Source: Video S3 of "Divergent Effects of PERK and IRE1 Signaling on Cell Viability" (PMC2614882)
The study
Protein misfolding in the endoplasmic reticulum (ER) switches on several signalling pathways at once, including those of the ER proteins PERK and IRE1. The authors use engineered, drug-controlled versions of each protein in human embryonic kidney (HEK293) cells to activate one pathway at a time, without protein misfolding, and ask what each does to the cells.

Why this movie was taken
It is the IRE1 part of the live-imaging comparison. Both panels show HEK293 cells expressing IRE1[I642G], a mutant controlled by the ATP analogue 1NM-PP1. Left: mock solvent (dimethylformamide). Right: 1NM-PP1 (1 µM). Phase-contrast, 10× objective, no fluorescent marker. Images were acquired every 5 min for 48 h after drug or solvent was added; about half the frames in the file seem to be repeats, so distinct frames may be about 10 min apart. A clock in minutes is printed at the top of the right panel. No scale bar.

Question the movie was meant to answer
Over 48 h, do cell number and cell shape differ between 1NM-PP1-treated and mock-treated cells, and if so, how?

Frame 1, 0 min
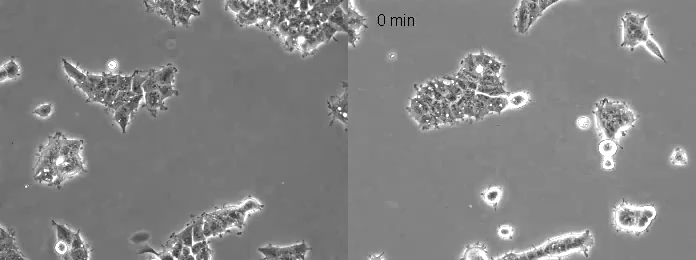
These HEK293 cells carry IRE1[I642G], an ER-membrane sensor with an enlarged ATP pocket. Normally, misfolded proteins in the ER lumen make IRE1 cluster and phosphorylate itself, which switches on its cytosolic RNase. The RNase splices XBP1 mRNA, and the resulting transcription factor raises ER folding and degradation capacity. In this mutant, other work shows that 1NM-PP1 occupying the pocket switches on the RNase and XBP1 splicing without misfolding [PMC7914947]. The experiment therefore asks whether IRE1 signalling alone changes growth, survival or shape; phase contrast shows those outcomes, not splicing itself.

At 0 min the drug has had no time to act, so this is the baseline. In both dishes the cells are attached and sparse, gathered in cohesive epithelial-like islands with a few singles, and open substrate leaves room to proliferate. Short spikes around island edges are probably filopodia or retraction fibres gripping the dish. The two dishes are not quite matched: the cells about to be treated include more round singles and thick, bright-rimmed groups, so they are less fully spread, while mock cells lie flatter and cover slightly more substrate (about 27% against 25%). Round, bright cells could be mitotic, poorly attached or dying, and one frame cannot say which. Growth should be judged relative to each panel's own start, after settling.

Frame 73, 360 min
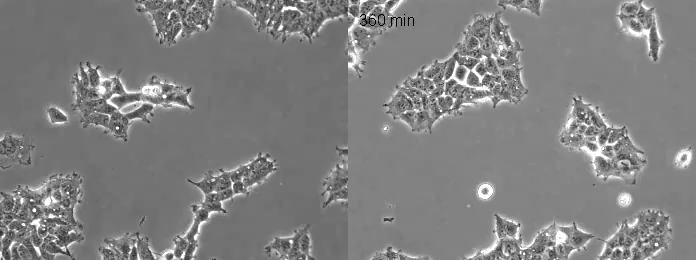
After six hours with 1NM-PP1, the IRE1[I642G] cells stay healthy-looking and adhesive, and nothing yet separates them clearly from mock. IRE1's RNase has probably been active for hours, but any XBP1 output has not visibly slowed spreading or killed islands. Treated cells flattened, most quickly in the first two hours: the rounded cells below the small island spread and joined it, showing that they were incompletely attached. Mock cells also spread in those two hours, so this probably reflects settling after plating or handling, rather than IRE1 signalling.

Islands in both dishes then remodel through protrusion and traction against cell-cell adhesion. Mock cells pull one island open around a gap, stretch another into a narrow bridge, and merge islands; treated cells open bright seams between neighbours.

One treated single cell has stayed round since about 180 min, longer than a typical mitosis, so it may be detaching, arrested or dying. Treated coverage rises from about 25% to 34% by 120 min and then holds near 36%; mock peaks near 39% and falls back to about 34%, partly because islands at one border move out of view. Spreading and migration therefore dominate these areas, which are a poor measure of division.

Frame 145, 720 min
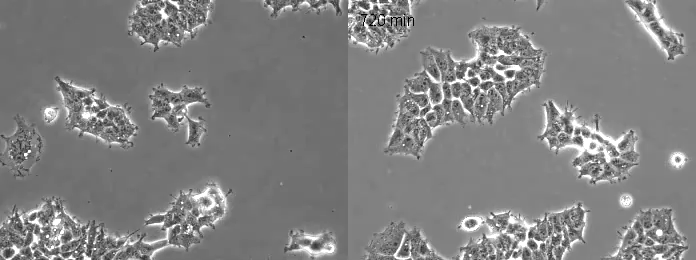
Twelve hours into 1NM-PP1, IRE1[I642G] cells are still adhesive, motile and expanding as sheets, so IRE1 signalling, if on as expected, has caused no obvious loss of viability. The two dishes begin to separate here: treated cells go from about 36% to 46% of the substrate, while mock stays near 33%. I would not yet call this faster division, because mock islands at one border drift out of view and treated cells enter it. The largest treated island broadens, with bright seams outlining its cells; similar seams appear in mock islands, so I would not credit them to the drug.

Contractility and adhesion keep reshaping both populations. The mock island's ring collapses to one strand by 420 min, which thins and parts by 540 min, leaving two islands. A treated island bends into a crescent around 540 min, then spreads again.

Single cells alternate between rounding and spreading: a mock cell looks two-lobed at 660 min but is one compact body at 720 min, so I would not call it division. A treated single that was round at 360 min flattened by 405, so it was alive, and then rounded again by 495. Two other round treated cells stay round, so they are poorly attached, arrested or dying.

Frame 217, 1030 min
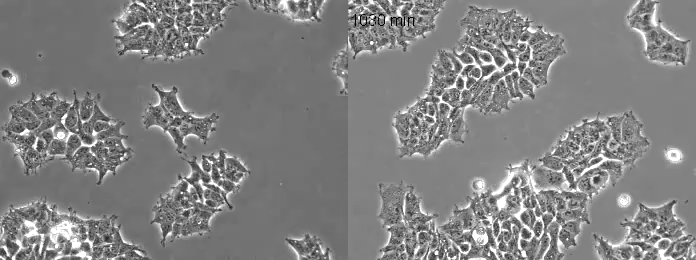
At about 18 hours (1080 min), the drug-treated IRE1[I642G] cells are still migrating and gaining area collectively, and mock cells now expand too; each dish gains a little under 30% over this interval, with treated ahead at about 59% coverage against 42%. The treated crescent closes into a compact oval by 810 min, then spreads toward the colony below. That colony extends a cell-tipped protrusion, the two meet at about 990-1035 min, and by 1080 min they form one sheet. Presumably lamellipodia close the distance and cadherin contacts hold it. Cell adhesion and motility therefore survive the treatment.

Mock cells remodel similarly: one island breaks its tether to the lower colony by about 855 min, while a smaller one extends a long arm by 945 and draws it in by 1035. A flat mock cell or pair rounds up by 855 min, respreads by about 950-990 and joins its neighbour. Mitosis is plausible, but daughters are not resolved.

Two round treated cells stay put throughout, too long for normal mitosis; they may be arrested, dying or only poorly attached. Such isolated cells do not show drug toxicity. Any division-rate difference still needs counts.

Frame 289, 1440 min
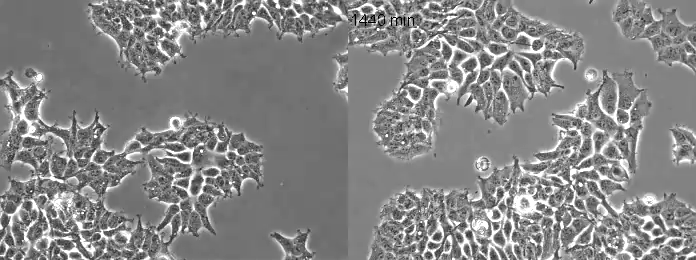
At 24 hours, IRE1[I642G] cells under drug cover substrate as cohesive sheets and are clearly ahead of mock, at about 74% against 51%, so a full day of presumed IRE1 signalling has not blocked growth or survival. Cell spacing inside the islands looks similar in the two dishes, so the larger treated area probably means more cells in view, by division, migration or both. Neighbouring treated colonies merge in two places by about 1320 min, while the arm above the lower colony advances behind broad, flattened cells, probably led by lamellipodia.

Mock cells show how such mergers begin: the small island stretches out arms by 1260 min, touches the island below by about 1305 and is absorbed by 1395, leaving one cell behind. By 1440 the left-hand island has joined both neighbours, with pockets of bare substrate between their contacts. Fusion makes islands larger without adding cells, so it is not evidence of division.

One of the two long-round treated cells elongates from about 1200 min and flattens by 1305, so it was alive; the other stays round. A blebby, shifting round body that enters the gap between the colonies at about 1300 min may be dying, but mock has loose round cells too.

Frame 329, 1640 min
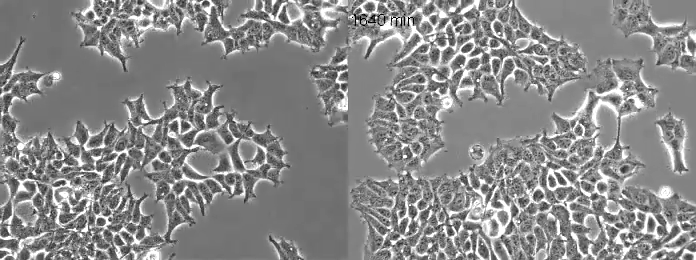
At about 27 hours, the drug-treated IRE1[I642G] cells still advance as sheets while staying tightly packed. The lower treated colony widens toward the mock side and closes on the lobe above without its cells becoming conspicuously flatter. Holding density while gaining area suggests added cells, though migration into view could contribute.

Traction also works against cohesion. The flattened cells leading the treated arm pull away from those behind; by 1565-1575 min the neck thins to a strand, probably stretched by actomyosin tension. At 1640 the same cells appear to touch the upper colony's extending tip.

Mock cells behave similarly: one side link draws out into a thin cable by 1505 min, but the neighbouring islands join broadly and fill pockets between them, while new gaps open inside the right-hand island.

Several cells round up briefly in both dishes, without resolvable daughters. One round treated body drifts out of view by 1540 min, so it was unattached. Treated cells remain well ahead in coverage, at about 82% against 61%; whether that reflects faster division is unproven, and shape does not differ convincingly.

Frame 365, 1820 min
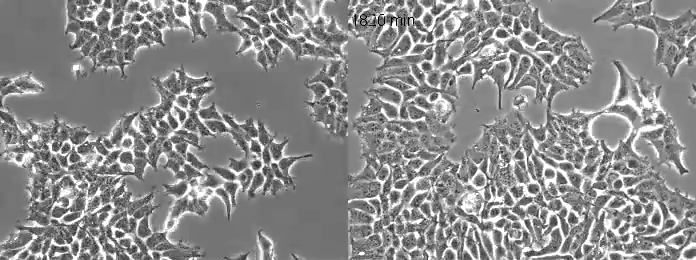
At about 30 hours, the drug-treated IRE1[I642G] cells are closing the remaining bare substrate as one sheet. The upper colony's left lobe spreads onto the lower colony and is continuous with it by about 1760 min, leaving a shrinking pocket between them. The strand from the lower colony to the arm does not snap: it shortens and thickens, probably as cells pull along it, and rims a rounded hole. A slim neighbouring group touches the arm briefly at about 1670-1685 min, lets go, then attaches stably by 1790. The round, granular body that has been in the gap since about 1300 min is displaced across it, so it is at best loosely held.

Mock cells pull apart the bridge inside their right-hand island, merging its gaps into one large ring by about 1730-1760 min, which then narrows.

Treated cells now cover about 90% of the substrate against about 65% in mock, without obvious thinning. This argues against growth inhibition, but migration into view means counts are still needed to show faster division.

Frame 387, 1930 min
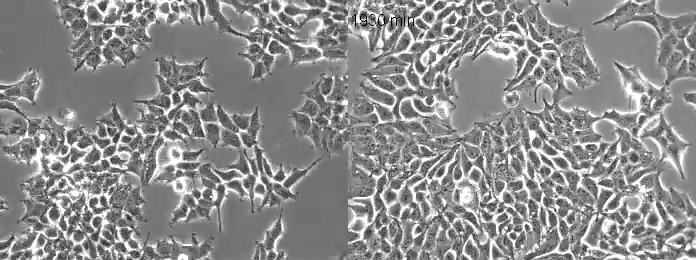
IRE1[I642G] cells under drug are still migrating and pulling as a connected sheet, but closure stalls: the pocket between their two colonies widens again, by about a quarter since 1820 min. A slender cell reaches into it from the upper colony until about 1895 min. By 1910 that cell has withdrawn and the colony's edge is thick and rounded back, probably because actomyosin tension beat substrate adhesion. The hole by the arm does the opposite and narrows to a small notch as the sheet advances. The loose round body now sits against the upper colony's tip.

Mock cells remodel similarly. The lower lobe of the ringed island loses its link to the colony by about 1855 min, opening the enclosed pocket, while elongated cells help fill the cleft farther in. Two cells in that island look round and bright by 1930; mitosis is possible, but daughters are not resolved.

Treated cells still cover more substrate and stay packed, so the case against growth inhibition is unchanged.

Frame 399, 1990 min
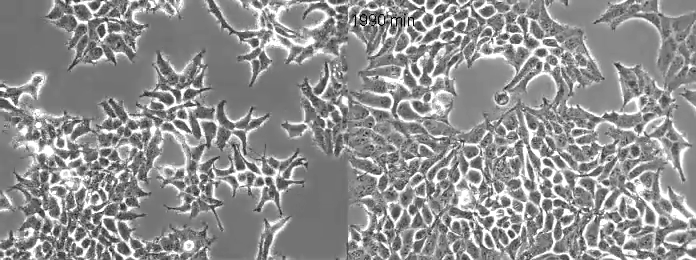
IRE1[I642G] cells under drug hold a dense, continuous sheet, while the mock islands are pulling in and splitting. In the mock right-hand island, the slender cells linking its upper arm to its lower lobe part by about 1970 min, probably because contraction exceeds junction strength, leaving a star-shaped lobe tied to its inner neighbour. Mock edges, including those of the island beyond, draw into tapered points. I would not call this a drug difference yet: mock cells have more free edge, and their islands have spread and retracted before.

The two round mock cells noted at 1930 min lose their bright, thick profile by about 1960-1970, so they probably respread; mitosis remains possible, without resolved daughters.

In treated cells, the pocket's thick upper edge flattens by 1990. That edge may have included a mitotic cell rather than only retraction, as I suggested. Beside it, a slender cell from the upper colony reaches the long-lived round cell, and an arched gap widens behind it. Treated coverage remains higher.

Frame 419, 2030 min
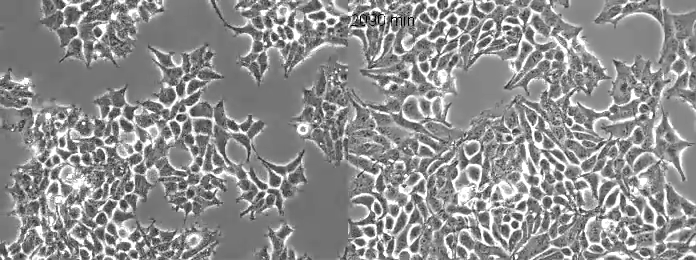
By about 2090 min, the drug-treated IRE1[I642G] cells are still advancing as a packed sheet. Broad, flat protrusions from the lower colony, probably lamellipodia, push into the pocket, though its area hardly changes. Cells of the upper colony nearly close the arched gap behind their tip, which falls to about a fifth of its area by 2090. The loose round body is last clear against that tip at about 2025 min and is not recognisable there by 2040. It may have detached, slipped over the neighbouring cells, or flattened.

The mock islands' retraction is temporary. The inner island makes contact with the large left colony from about 2025 and is joined to it by 2090, narrowing the hole they enclose. The star-shaped lobe swaps partners: its side link thins while the upper arm reaches it by slender processes.

One mock edge cell is round and bright from 2075, plausibly mitotic, and swollen, blebby bodies in the crowded mock colony may be dying. Treated coverage remains higher, at over 90% against about 75%, and shape is not convincingly different.

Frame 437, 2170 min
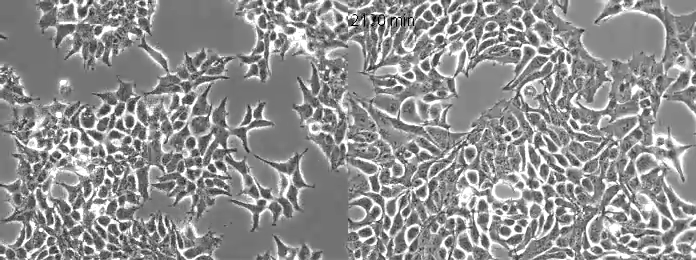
Drug-treated IRE1[I642G] cells remain a cohesive, viable-looking sheet between 2090 and 2180 min, and their main pocket narrows by only about 15%, so protrusion and edge tension are probably nearly balanced. Small gaps persist or widen inside the sheet. The arched gap beside the pocket reopens a little by 2115 min, and at 2120 a round, granular body suddenly occupies it inside a bright ring. Arriving at full size within one or two frames fits a loose body, perhaps the one lost from the nearby tip, better than a cell rounding for mitosis. A flat, pointed cell near the far edge becomes thicker and spikier, probably retracting.

The mock islands change faster. The hole between the inner island and the left colony fills, and the inner island contacts the upper-right one by about 2165. A spindle-shaped cell leaves its tip and bridges, or almost bridges, to the top island, while the neighbouring star-shaped lobe opens into a U. In the crowded left colony, swollen, bright bodies give way to smooth gaps, consistent with dying cells losing adhesion, though neighbours' contraction could open them too. The round mock edge cell still has not visibly divided.

Mock coverage is catching up by spreading and island fusion, so this does not show faster division.

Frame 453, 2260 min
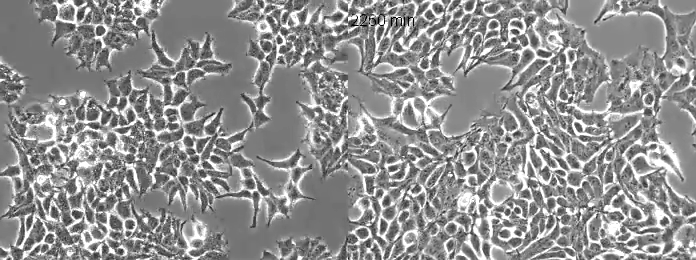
IRE1[I642G] cells under drug still hold a dense, viable-looking sheet, with junctional tension and spreading roughly balanced. Beside the main pocket, thickened cells brighten from about 2205 min, and a gap opens between the upper lobe and the lower sheet. Flat protrusions persist along the pocket's lower edge. The ringed round body loses its bright outline by about 2235 min as neighbours crowd in, but a granular core remains recognisable among them to 2260, shifted slightly. It does not respread or divide, so a loose, engulfed or dying body is likelier than mitosis. The spiky edge cell narrows into a blade along the sheet margin, which fits retraction better than mitotic rounding.

Mock islands exchange partners. The inner island pulls back from the upper-right one, and its spindle cell swings upright, touching or nearly touching the top island without forming a lasting join. Meanwhile the upper-right arm and the small star-shaped cluster become a continuous chain. In the crowded left colony, cells extend across the smooth gaps and largely fill them, while another gap opens nearer its edge. Bright, blebby material accumulates between, probably dying or piled-up cells.

Treated coverage remains higher, without counts showing faster division.

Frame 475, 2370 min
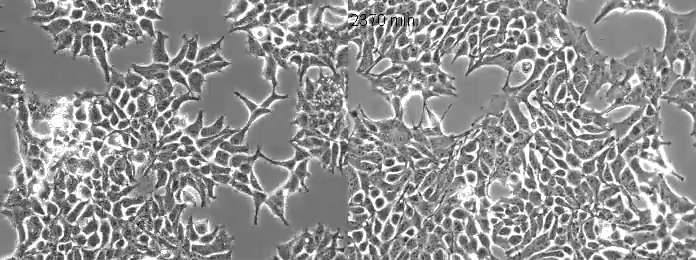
Mock IRE1[I642G] cells keep joining islands through protrusions. Between the inner island and the lower colony, slender cells reach across the cleft by about 2295-2315 min. A strand then spans it, and by 2370 flat, spread cells fill most of it, probably pulled in by actomyosin and held by new junctions. The star-shaped group closes its U into a ring, and the top island sends a tapered arm down to the left colony's edge, at or near contact. Bright, blebby material keeps building up in that crowded colony, consistent with dying or piled-up cells.

Drug-treated cells change less. The thickened cells beside the pocket thin into strands as the gap there clears, suggesting tension is winning locally. On the pocket's opposite edge a round body with a dark, granular centre appears within a frame or two at about 2290-2295 and by 2335 sits inside a bright oval. Its sudden arrival, its likeness to the granular body last seen one or two cells away, and the lack of daughters favour a loose, dying or engulfed body over mitosis. The treated sheet remains dense and viable-looking, with no convincing growth penalty.

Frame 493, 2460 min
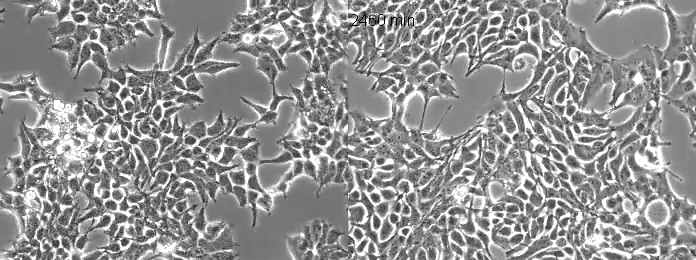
IRE1[I642G] cells under drug keep their dense sheet intact, and tension opens it only locally. The granular round body beside the pocket has not divided: from about 2430 min its bright oval opens toward the pocket, leaving a curl around the body by 2460. With no daughters after more than two hours, a dying or engulfed cell is likelier than mitosis. Nearby, a slender process spans the pocket's narrow end. Farther left, one strand detaches from the upper colony, leaving a spike, while the other holds. Near the sheet's far edge a round, bright-rimmed clearing appears by 2445, probably neighbours pulling apart.

Mock cells fill the notch beside the crowded colony's bright patch by about 2400-2415, but another gap opens at the margin by 2460. Rounded, blebby bodies persist there, probably dying or piled-up cells, so this debris does not require the drug. The inner island's cells stretch into spikes, and one briefly reaches toward the upper-right island around 2400. Treated coverage remains higher, at about 93% against 85%, with no growth penalty evident.

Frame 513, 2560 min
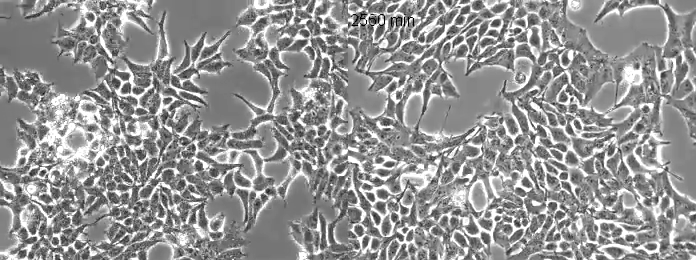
At about 43 hours, mock IRE1[I642G] cells are tearing a hole in their most crowded patch. Amid the bright, blebby bodies a clearing appears by about 2510 min, is plainly bare by 2525, then rounds up and persists to 2560. Probably dying or piled-up cells let go there while neighbouring junctions pull the rim back, so overcrowding can break a sheet without drug. Elsewhere mock islands still fuse: the left colony's advancing edge reaches the right-hand group by about 2495, and by 2560 cells bridge the cleft around a smaller enclosed gap.

Drug-treated cells open and close small holes within their sheet. The bright-rimmed clearing near the far edge shrinks by 2495 and fills soon after, while an oval gap farther in lengthens beside a strip that opens and partly refills. The main pocket hardly changes. One treated cell near the upper gap turns round and very bright from 2525, possibly mitotic or dying. The treated sheet stays dense, with no evident growth penalty.

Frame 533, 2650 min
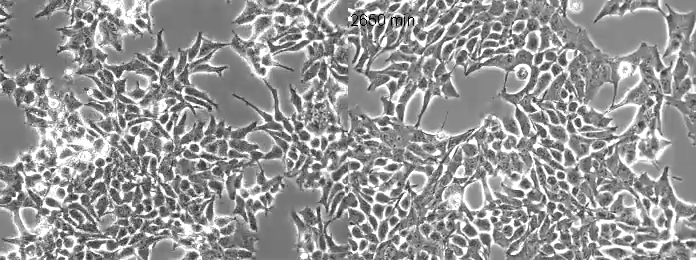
The crowded mock sheet heals one tear and opens others. Its hole still stands at about 2575 min, narrows by 2595 and is gone by 2610, filled by neighbouring cells and bright, loosely attached material. As it closes, another gap enlarges near the colony's lower left from about 2610, and an oval one appears above by 2660. This fits junctional tension shifting within a sheet weakened by probable cell death. Elsewhere in mock, the upper-right arm's link to the lower group thins to a strand, and a tall spike on the left colony shortens.

In IRE1[I642G] cells under drug, the main pocket is nearly static. The bright cell near the upper gap stays round for about two hours with a thin process below it. Without daughters, retraction or death is likelier than normal mitosis. Gaps below it widen, while the curl around the granular body closes into a ring again. The treated sheet remains dense, with no evident growth penalty.

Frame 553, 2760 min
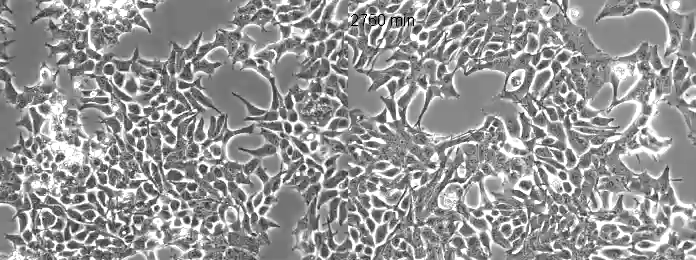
Mock IRE1[I642G] cells keep shifting tension between weak points in their crowded sheet. The lower-left gap closes after about 2660 min, but the small oval opening just above the bright, blebby patch does not: it enlarges by about 2690, roughly doubles again between 2730 and 2760, and is crossed by slender processes. A second gap opens farther above it from about 2660 and also persists. Probably dying or piled-up cells weaken adhesion there while neighbours pull the rims back. Elsewhere the mock sheet still spreads: its edge narrows the lower channel toward the right-hand group, while a curved clearing opens around one projecting cell by 2680 and is already shrinking by 2760.

Under drug, the main pocket barely changes. The bright cell near the upper gap stays compact to about 2710, then by 2725-2760 becomes a broader, speckled, blebby body. That favours death, probably apoptosis, over mitosis. The granular body's surrounding oval is drawn into a pointed lens, probably by tension from neighbouring cells. Such losses remain isolated; the sheet is dense, and both dishes contain probable dying cells, so no growth penalty is evident.

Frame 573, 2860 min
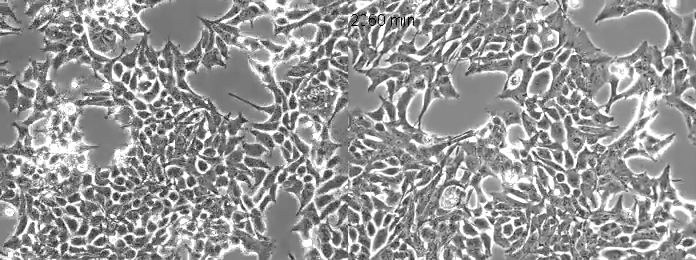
Mock IRE1[I642G] cells lose their hold on the crowded patch and tear open its largest hole yet. The gap above the blebby material narrows until about 2795 min, then extends down into the patch by 2825, and by 2845-2860 is a broad, bare clearing. Bright material piles up on its rim, so probably dying or loosely attached cells give way while neighbours' actomyosin pulls the edge back. A second clearing widens just above, stranding one round body. Elsewhere mock cells still spread: the curved clearing around the projecting cell fills by about 2795, though a new round gap appears in the right-hand group by 2845.

Under drug, the main pocket and the lens around the granular body hardly change. The speckled, blebby body beside the upper gap persists without respreading, supporting death.

Near 48 h, treated cells remain a dense sheet, with no visible growth penalty or convincing shape difference from mock; relative cell number still needs counts.

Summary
IRE1[I642G] lets 1NM-PP1 switch on IRE1's RNase and XBP1 splicing without ER misfolding (known from other work [PMC7914947]; the movie shows only consequences for whole cells). At 0 min, both HEK293 populations are sparse, adherent islands covering about a quarter of the substrate; the cells to be treated are somewhat rounder. Both spread over the first 2 h, probably settling after handling. Treated cells then pull ahead, from about 46% against 33% coverage at 720 min to 74% against 51% at 1440, as islands spread, pull against their junctions and merge; treated colonies join by 1035-1080 and again by about 1320 min. By about 1800 min treated cells form a packed sheet over 90% of the substrate, against about 65% in mock. That sheet then plateaus around a persistent pocket, where protrusion and junctional tension probably balance. Mock islands retract locally around 1990 min, fuse, and reach similar coverage by 2860. From about 2180 min, a crowded mock patch accumulates blebby, probably dying cells and repeatedly tears, most widely by 2860. Treated cells also show isolated probable deaths, but the sheet persists.

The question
Partly answered. IRE1 activation causes no loss of growth or viability over 48 h, unlike tunicamycin or PERK activation, which leave cells rounded and sparse in the companion movies. Treated cells expand sooner: from similar starts, coverage roughly triples by 24 h in treated but about doubles in mock. A rough automated count of cell-sized bodies agrees: similar at the start, about 1.5 times more in treated at 24 h and 1.4 times at 30 h, then equal by 48 h once the treated field has filled. This favours equal or faster net proliferation under IRE1 signalling, but migration across the borders, unresolved divisions, a less spread treated start and one field per condition prevent proof. Coverage also varies between mock fields of the companion movies. Shape does not differ in kind: both populations remain polygonal to spindle-shaped, adherent and cohesive. Treated cells are locally more aligned in late frames.

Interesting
1. Mock cells accumulate blebby material and tear open their crowded patch (2460, 2860 min), while treated cells show only scattered losses. IRE1 output might protect crowded cells, or this may be one locally overgrown or poorly attached patch. Low confidence. Test with caspase-3/7 and membrane-permeability dyes across many fields at matched density.

2. Treated cells align in elongated streams, and their local alignment exceeds mock increasingly from 1440 to 2860 min. This could reflect earlier crowding and collective flow, or an IRE1 effect on the cytoskeleton. Moderate confidence in the difference in this field, low in its cause. Segment cells at matched density, with an RNase-dead IRE1 and 1NM-PP1 on parental cells as controls. In other lines without an engineered kinase, 1NM-PP1 itself slows migration and proliferation [PMC13161952]; if that holds here, it would not explain the faster expansion.

3. The treated sheet's main pocket stays open, with little net change from about 1900 to 2860 min, despite protrusions along its rim, while smaller holes close. Rim tension may balance crawling. High confidence in its persistence, low in the mechanism. Image actin and myosin, then cut the rim with a laser or inhibit ROCK, and compare with mock gaps of equal size.

